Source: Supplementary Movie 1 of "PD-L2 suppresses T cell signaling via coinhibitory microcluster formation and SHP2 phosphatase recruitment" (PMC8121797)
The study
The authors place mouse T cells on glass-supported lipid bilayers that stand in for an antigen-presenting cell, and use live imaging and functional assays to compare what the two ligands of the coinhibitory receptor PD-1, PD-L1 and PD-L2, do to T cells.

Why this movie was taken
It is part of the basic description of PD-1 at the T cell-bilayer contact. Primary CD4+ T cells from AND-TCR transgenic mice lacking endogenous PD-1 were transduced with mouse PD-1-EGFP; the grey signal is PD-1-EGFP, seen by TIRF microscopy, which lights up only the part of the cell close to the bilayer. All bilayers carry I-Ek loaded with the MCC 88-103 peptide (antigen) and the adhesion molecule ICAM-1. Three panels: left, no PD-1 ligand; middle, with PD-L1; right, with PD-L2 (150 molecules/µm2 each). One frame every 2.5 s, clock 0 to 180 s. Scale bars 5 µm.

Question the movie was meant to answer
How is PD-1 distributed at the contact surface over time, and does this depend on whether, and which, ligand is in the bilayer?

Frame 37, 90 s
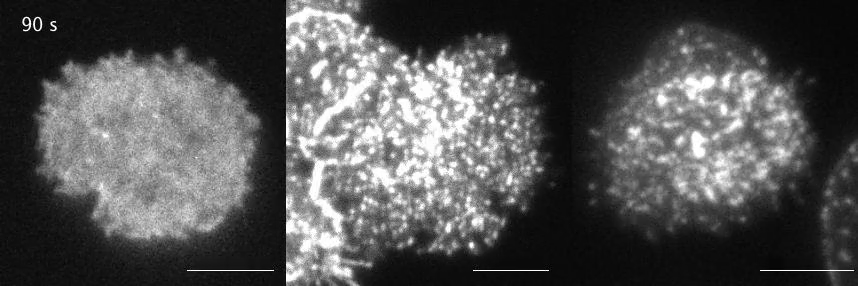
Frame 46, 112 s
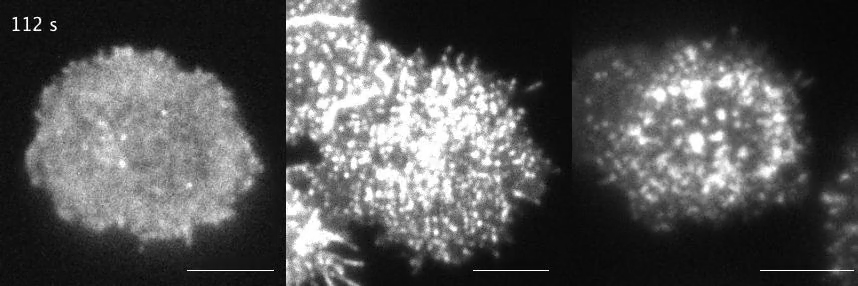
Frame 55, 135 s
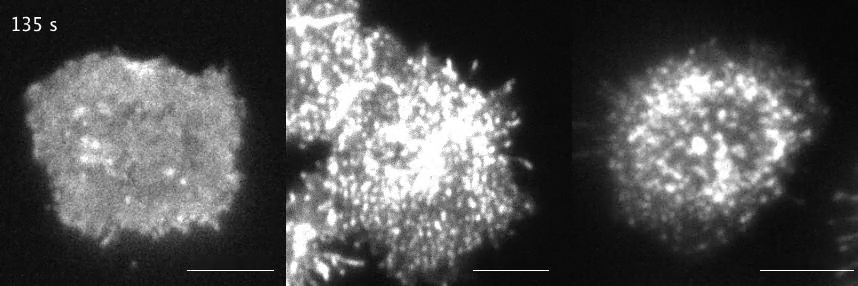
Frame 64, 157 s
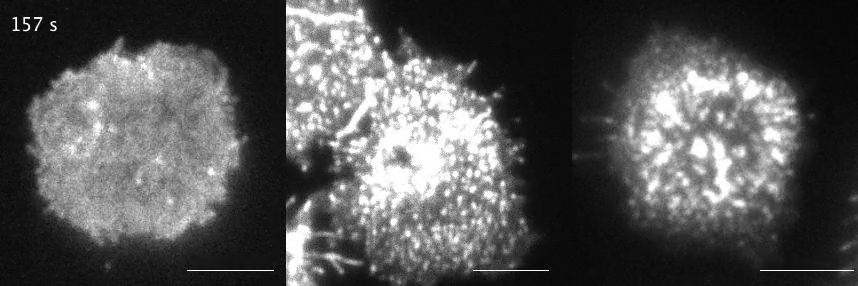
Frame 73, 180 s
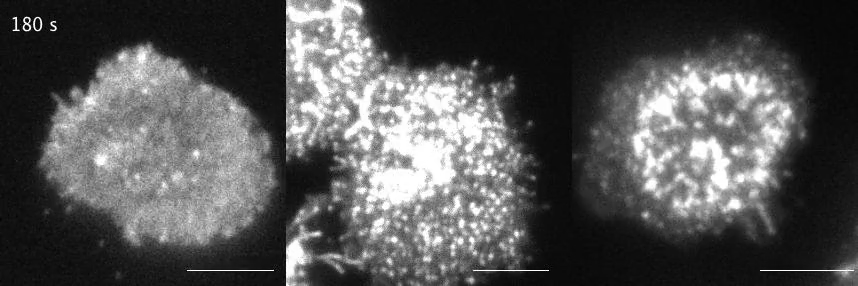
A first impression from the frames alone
Late-landing membrane on PD-L2 no longer forms bright PD-1 clusters, although early membrane did. Seen: at 25-45 s a row of bright puncta lines the PD-L2 margin, but lobes at 90-102 s, 102-122 s, around 152 s and 172-180 s hold mostly dim, diffuse signal. Newly covered membrane on PD-L1 at 137-180 s fills with many discrete puncta. The notes report that total PD-1 on PD-L2 levels off from about 150 s. Inference: higher-affinity binding may have used up the free surface PD-1, so the synapse loses the ability to cluster PD-1 in new territory. Alternatives are looser lobe apposition, short lobe lifetime, local ligand depletion under the lobe, or lower PD-1 expression in this cell.

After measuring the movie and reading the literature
Late-landing T cell membrane makes fainter PD-1 clusters
In the single T cell that could be followed on a PD-L2 surface, all six membrane patches that landed late still gathered the receptor PD-1 into dots, but the dots were less than half as bright as early ones; the cause is untested.

What is missing comes first. The movie shows PD-1 alone, with one measurable cell per ligand, so no cause can be tested here, and the tests that would decide it (TCR, membrane dye, labelled ligand, many cells) cannot be run.

A T cell settling on an antigen-bearing bilayer spreads for under a minute, then pushes out and withdraws small lobes. The first reader saw that on PD-L2 these late lobes look smooth, whereas the early margin was lined with bright PD-1 dots, and proposed that tight binding had used up the receptor.

The dimming is real in this cell. In 6 of 6 late landing events the puncta have median brightness 9.6-14.4 against 30.8 early; by frame the ratio is 0.38. But clusters still form: the lobes contain dots, at near-early density for most of the movie, and they persist between frames well above chance. The decline starts by 55-88 s, earlier than reported. It is not general bleaching, as the no-ligand cell holds its level.

The contrast with PD-L1 is weaker than it looks. Overall that cell keeps 0.75 of its brightness, but where it lands on bilayer it never touched before, its late puncta are at 0.45 of early, against 0.28 on PD-L2. A time effect common to both cells is therefore likely, with a further difference that may belong to ligand or to cell.

Evidence on exhaustion is mixed. At 7.5-20 s after landing, haze-corrected unclustered signal on PD-L2 is nearly kept (34 to 27-32) while punctate contrast more than halves (16.7 to 6-7.5), and the PD-L1 cell loses more background. That argues against an emptied pool and against loose apposition. Yet in the freshest membrane background falls by about half, and over whole lobes to 0.5-0.8, so a smaller pool or looser contact may contribute. Ligand depletion is unlikely, because fresh bilayer is poorer than old.

I favour synapse maturation: PD-1 clusters sit on TCR clusters, and at 10 min the paper shows TCR gathered centrally with a skirt of diffuse PD-1 and small puncta. This is inference for 90-180 s. It is countered by the paper's other PD-L2 cells at 2 min, whose puncta reach the margin, so the claim stays with one cell.

The paper displays the dim border at 120 and 180 s without comment. Continual microcluster formation at lamellipodial edges is known, as is lamellipodial oscillation in this system. What is left is a measured dimming of PD-1 puncta by landing time, in one cell.

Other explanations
1. Free PD-1 used up by higher-affinity PD-L2 (first reader). For: total signal nearly plateaus while the core gains; background in the freshest membrane drops to 0.4-0.6 and over lobes to 0.5-0.8. Against: background is nearly kept at age 3-8 while contrast more than halves, and the PD-L1 cell loses as much or more background with less loss of puncta. Needs photobleaching of lobes or PD-1 titration; cannot be run. About 22%.
2. Looser apposition or optics. For: background also falls in the freshest lobes; no membrane marker. Against: it should dim both parts equally; the no-ligand rim does not dim, but that is a different cell. About 13%.
3. Bilayer PD-L2 depleted. For: preserved background with dim clusters. Against: never-touched bilayer is poorer still (0.28 versus 0.41), and the neighbour a few um away makes puncta of 22-27 at frames 37-47. Needs labelled ligand. About 8%.
4. Cell-to-cell difference alone (PD-1 level, crowded PD-L1 cell, margin partly retraction fibres). One cell per ligand, so untestable here. About 14%.

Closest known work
Nearest: PMC8121797 (source, opened): the same cells, PD-1 clusters on TCR clusters, inward movement, skirt at 10 min. Left as new: a measured fall in the brightness of PD-1 puncta in newly landed membrane within 3 min, in one cell.
PMC4923147 (opened, passages): TCR microclusters are continually made at lamellipodial edges and move inward. Same process; no PD-1 brightness by landing time in the passages.
PMC3421155 (opened, passages): AND T cells on I-Ek/ICAM-1 bilayers spread, contract and form new microclusters; contractile lamellipodial oscillation discussed. Same system without PD-1.
PMC10244369 (opened, passages): human PD-1 microclusters; no late-lobe analysis in the passages returned.
PMC12936205 (not opened, abstract opening only): outward microcluster movement with actin waves; different.
The original PD-1 microcluster paper was not found by search and not checked.

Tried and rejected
First masks followed the glow and were rebuilt with higher thresholds. Raw diffuse level is inflated by core haze, so three haze rings were tried. Spot density alone can be noise (no-ligand cell 2.7-3.3 peaks per um2), so persistence was tested. Depletion of old bilayer as the main cause on PD-L2: rejected, since fresh bilayer is dimmer. Slow growth: rejected within 30 s. My earlier statement that the PD-L1 cell simply kept its puncta did not survive the virgin/revisited split. The neighbour PD-L2 cell was tried as a replicate, but has too few newly landed spots after frame 40. Searches on receptor depletion gave nothing closer.

